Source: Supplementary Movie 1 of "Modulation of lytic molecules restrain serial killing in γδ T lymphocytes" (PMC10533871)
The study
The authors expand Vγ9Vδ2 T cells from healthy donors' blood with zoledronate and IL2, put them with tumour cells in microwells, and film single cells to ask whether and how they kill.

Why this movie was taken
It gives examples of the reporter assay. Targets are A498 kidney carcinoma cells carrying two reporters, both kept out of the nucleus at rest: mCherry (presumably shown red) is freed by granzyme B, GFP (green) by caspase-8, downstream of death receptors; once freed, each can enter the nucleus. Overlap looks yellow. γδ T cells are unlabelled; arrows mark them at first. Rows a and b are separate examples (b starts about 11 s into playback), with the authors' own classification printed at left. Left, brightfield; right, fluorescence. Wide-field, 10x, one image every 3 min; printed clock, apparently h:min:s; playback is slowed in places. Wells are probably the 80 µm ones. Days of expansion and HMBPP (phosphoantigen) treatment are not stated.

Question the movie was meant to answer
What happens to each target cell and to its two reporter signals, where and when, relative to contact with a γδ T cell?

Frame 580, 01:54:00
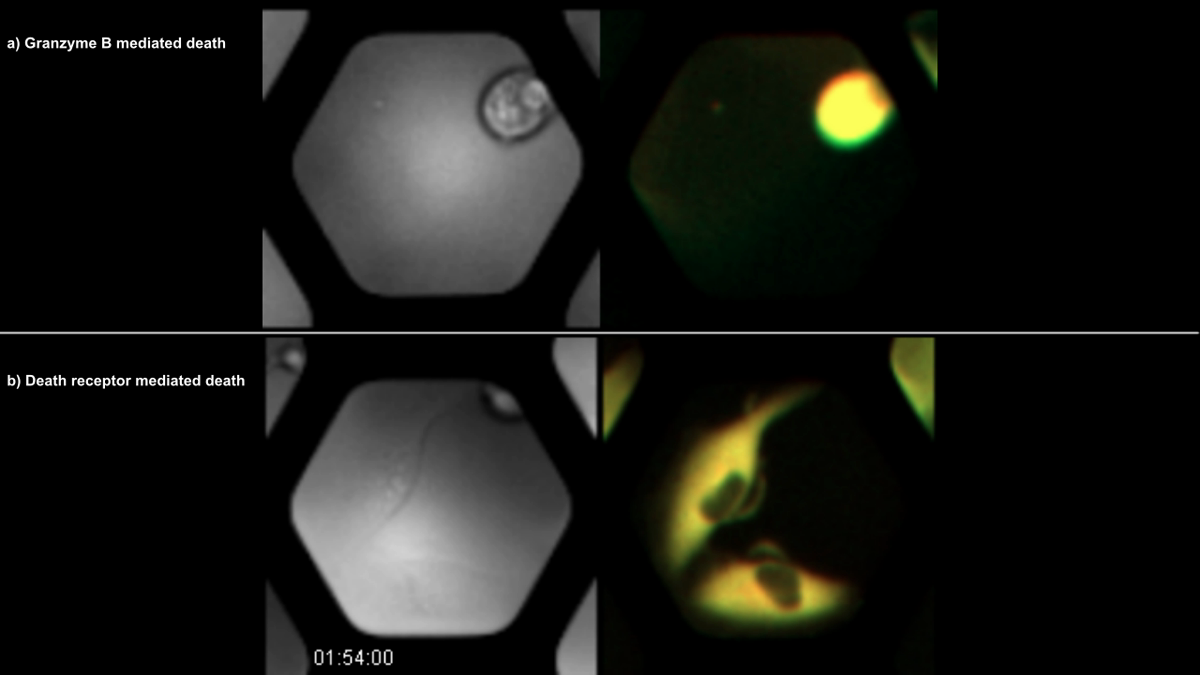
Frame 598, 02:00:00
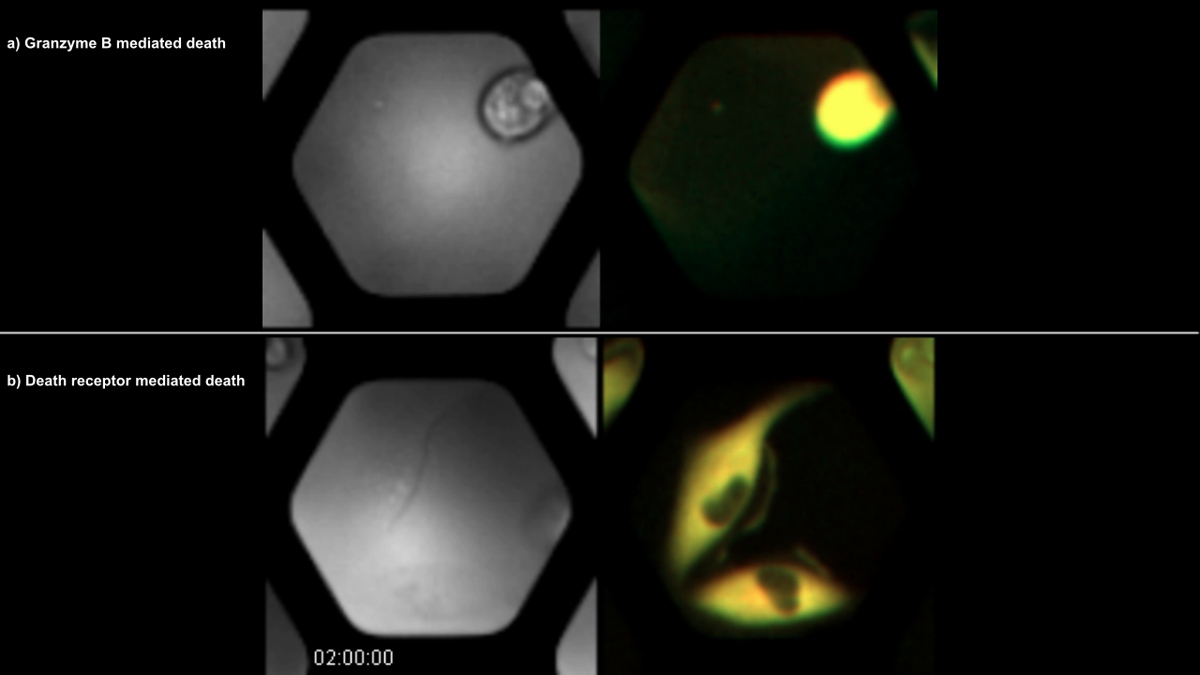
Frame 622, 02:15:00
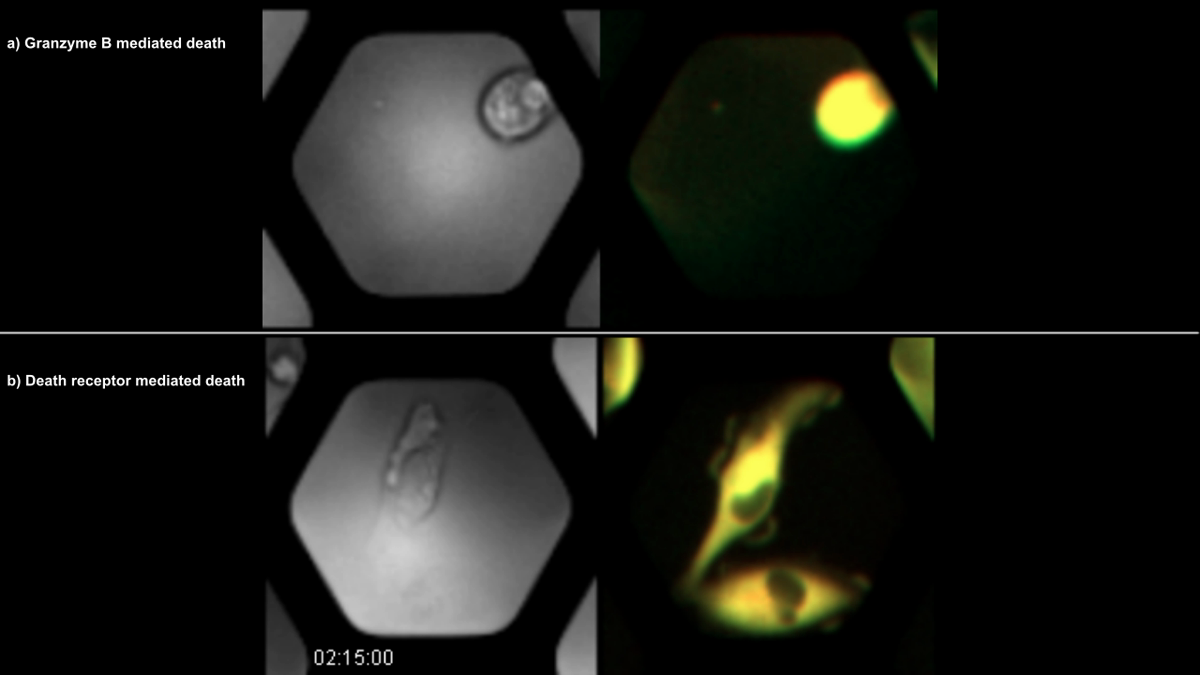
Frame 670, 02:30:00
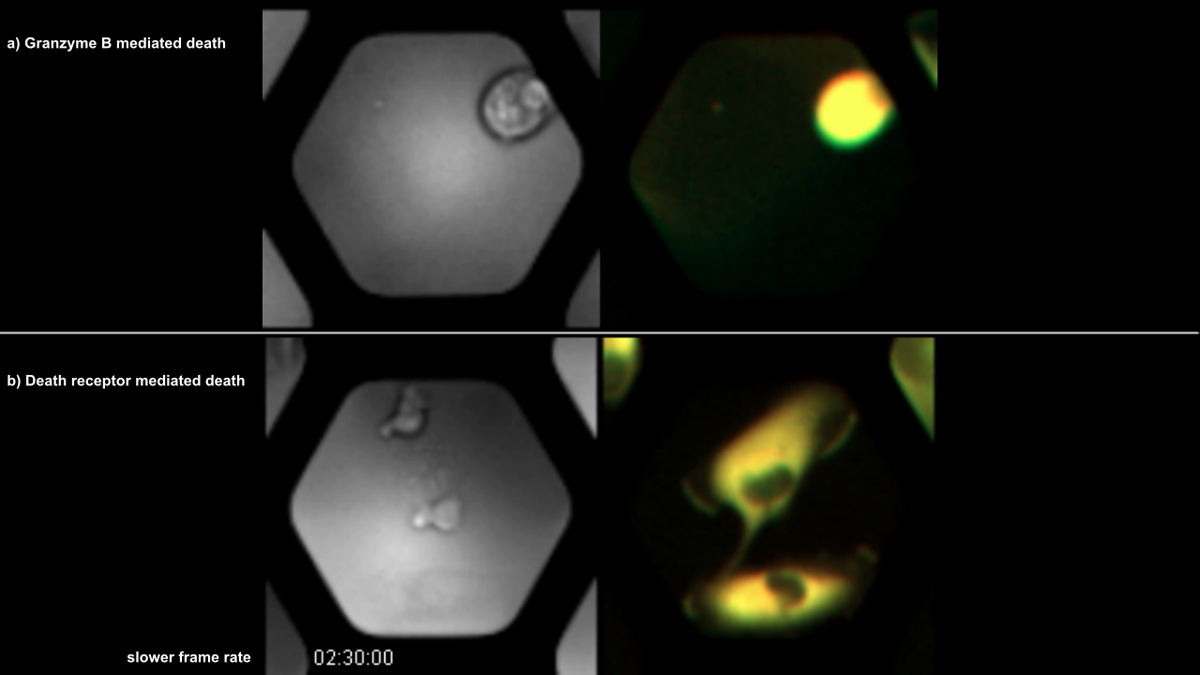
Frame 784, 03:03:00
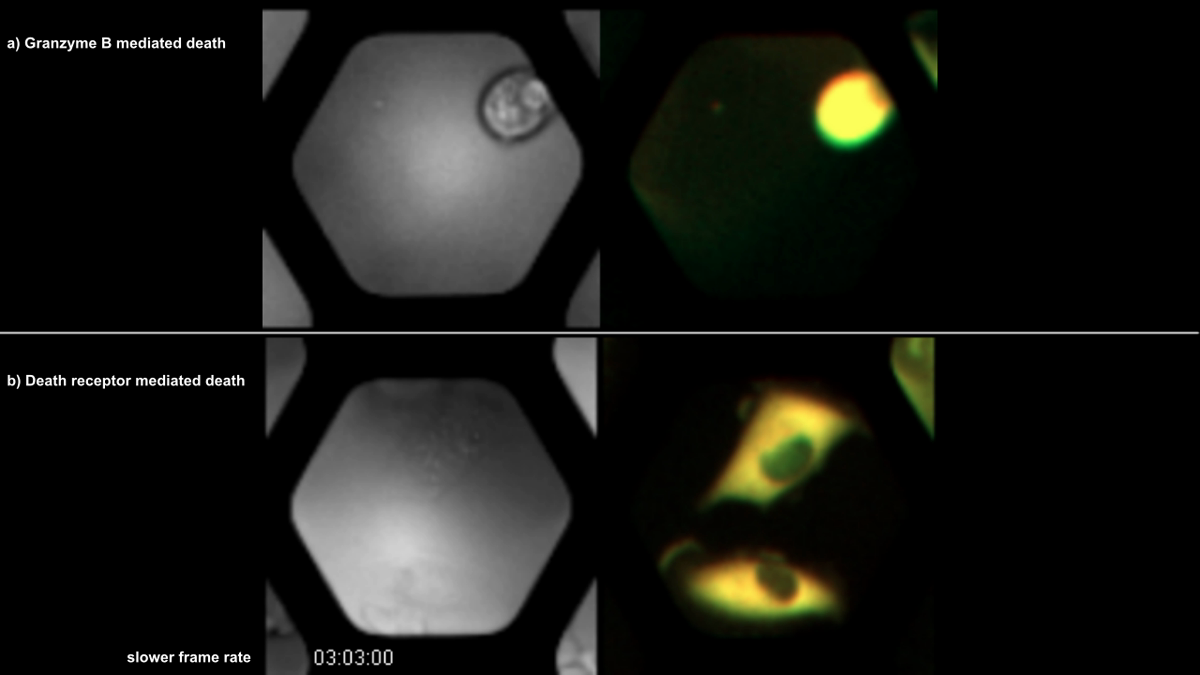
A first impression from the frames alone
A T cell appears to push under or into the target just before the first rise in nuclear GFP. Seen in frames: at 02:42 a round, reporter-free body sits within the trailing flank, surrounded by a ragged labelled rim, and brightfield shows only a faint outline there. A second T cell is at the upper end at the same time. The structure is gone by 02:45-02:51, when nuclear GFP begins to drift up. Inference: the T cell probably wedges beneath the flank or is briefly wrapped by it, which would greatly enlarge the contact area and could favour death-receptor clustering. A large vacuole or macropinosome is a less likely alternative. One coincidence, with several earlier contacts, does not identify the trigger.

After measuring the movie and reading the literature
Killer T cell briefly slips beneath tumour cell
In one single image, a killer T cell appears to lie under, or be partly wrapped by, the edge of a tumour cell that collapses 39 minutes later, but the earliest hint of the death signal may already have begun before that touch.

Two things cannot be claimed. Whether the T cell is above or below needs depth imaging, which a widefield movie cannot give. And the test of order, whether nuclear GFP rises only after the contact, did not support a trigger. What remains is one event, in one image, of one target.

That event is real. At 02:42 both reporters drop by about 65% in a patch of the first target's flank (red 160 to 55, green 150 to 54) and recover in the next image, while neighbouring cytoplasm brightens. A granular body of T-cell size lies at the same place in brightfield, with the low contrast of a spread cell. The T-cell count fits, two before and two after, although T cells also hide at the well wall. The best reading is a gamma-delta T cell displacing or enclosed by the flank (about 80%), probably beneath it (about 55%).

The controls are limited. Two usable T cells lying over target cytoplasm, at 01:24 and 02:45, leave no void. Several others overhang the cell edge and show low signal inside, so they cannot be used. In Supplementary Movie 3b, a round, high-contrast T cell coincides with a reporter-free hole (5 of 5 sampled images at 02:51-03:15). Holes at T cells therefore occur in 1 of 4 other movies opened, but need not mean that the T cell is underneath.

The order of events is uncertain. A masked measurement puts the sustained nuclear rise at 02:54-02:57, and absolute nuclear green rises only from 02:54. A second measurement shows the green-to-red excess drifting up from about 02:24 (1.34), through 1.48 at 02:42, with no step, while the surviving target stays at 0.94-1.16. Part of that drift is falling nuclear red, which cell flattening could produce. The target collapses 39 min after the event. Caspase-8 deaths in the paper average roughly 100-130 min after contact, with some much shorter. Earlier contacts, alone or added up, are more likely causes (about 90%). Receptor clustering is untested.

The paper separates committed from uncommitted contacts but, in the passages and figures seen, has no under-cell class. CD8 T cells gliding under astrocytes (PMC8100528) and immune cells entering carcinoma cells (PMC3610684) are already described. What is new is only the setting, in a single instance. Scoring such contacts across the authors' many wells would be the useful next step.

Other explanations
1. T cell pressing in from the side or above, or wrapped from the side (about 25%). For: labelled rim and bright patch; Movie 3b. Against: low brightfield contrast at 02:42; 2 of 2 usable overlying contacts leave no void.
2. Target vacuole or macropinosome (about 8%). For: round, dark, rimmed. Against: about 12 um, appears and vanishes within 6 min, granular in brightfield; would leave one T cell unaccounted for.
3. Ruffle or fold of the flank without a T cell (about 8%). For: this target ruffles throughout. Against: the other ruffles are thin arcs with no brightfield body.
4. Display, registration or splice artefact (about 2%). Against: second target and first nucleus unchanged; brightfield and fluorescence nuclei overlay.
5. For the death: earlier or accumulated contacts, with 02:42 incidental (about 90%). For: drift possibly from 02:24, slow caspase-8 kinetics, many prior contacts. Against: the masked measure and absolute nuclear green put the clear rise after 02:42; one case cannot settle it.

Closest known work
Nearest: PMC8100528 (opened). Human CD8 T cells on astrocytes; 'poking' cells push protrusions underneath astrocytes and 'slowly glided under the astrocyte monolayer'; poking is reduced by MHC-I block. Same: a human T cell going under an adherent partner in time-lapse. Differs: CD8 cells, astrocytes, no caspase-8 reporter. Left as new: only the setting (gamma-delta T cell, carcinoma target, death reporter) and a single instance.
PMC3610684 (opened): immune cells including T cells enter carcinoma cells; cites claims that NK emperipolesis triggers target death. Differs: full internalisation, no caspase-8 readout.
PMC8410835 (opened): sublethal hits from serial CD8 contacts add up; perforin-dependent, so only an analogy here.
PMC3824662 (abstract only): internalised killer cells die by granzyme B reuptake; here the T cell leaves.
PMC5810271 (abstract only): T cells crawl beneath endothelium.

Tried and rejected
Target 2 tracks in checks ran off to the image edge and were discarded; target 1 values from a check are kept because they speak against the proposed order. A check gave no output. My first conclusion, a clear onset 12-15 min after the event, was withdrawn after checks. Automatic T-cell segmentation also picks up well corners and misses T cells at the wall. The Movie 3b detector fails outside 02:48-03:27. Not run: raw data, z-stacks, systematic scoring of under-cell against ordinary contacts. Display values may be gamma-scaled, and low nuclear signal makes ratios sensitive to offset, blur and cell flattening.

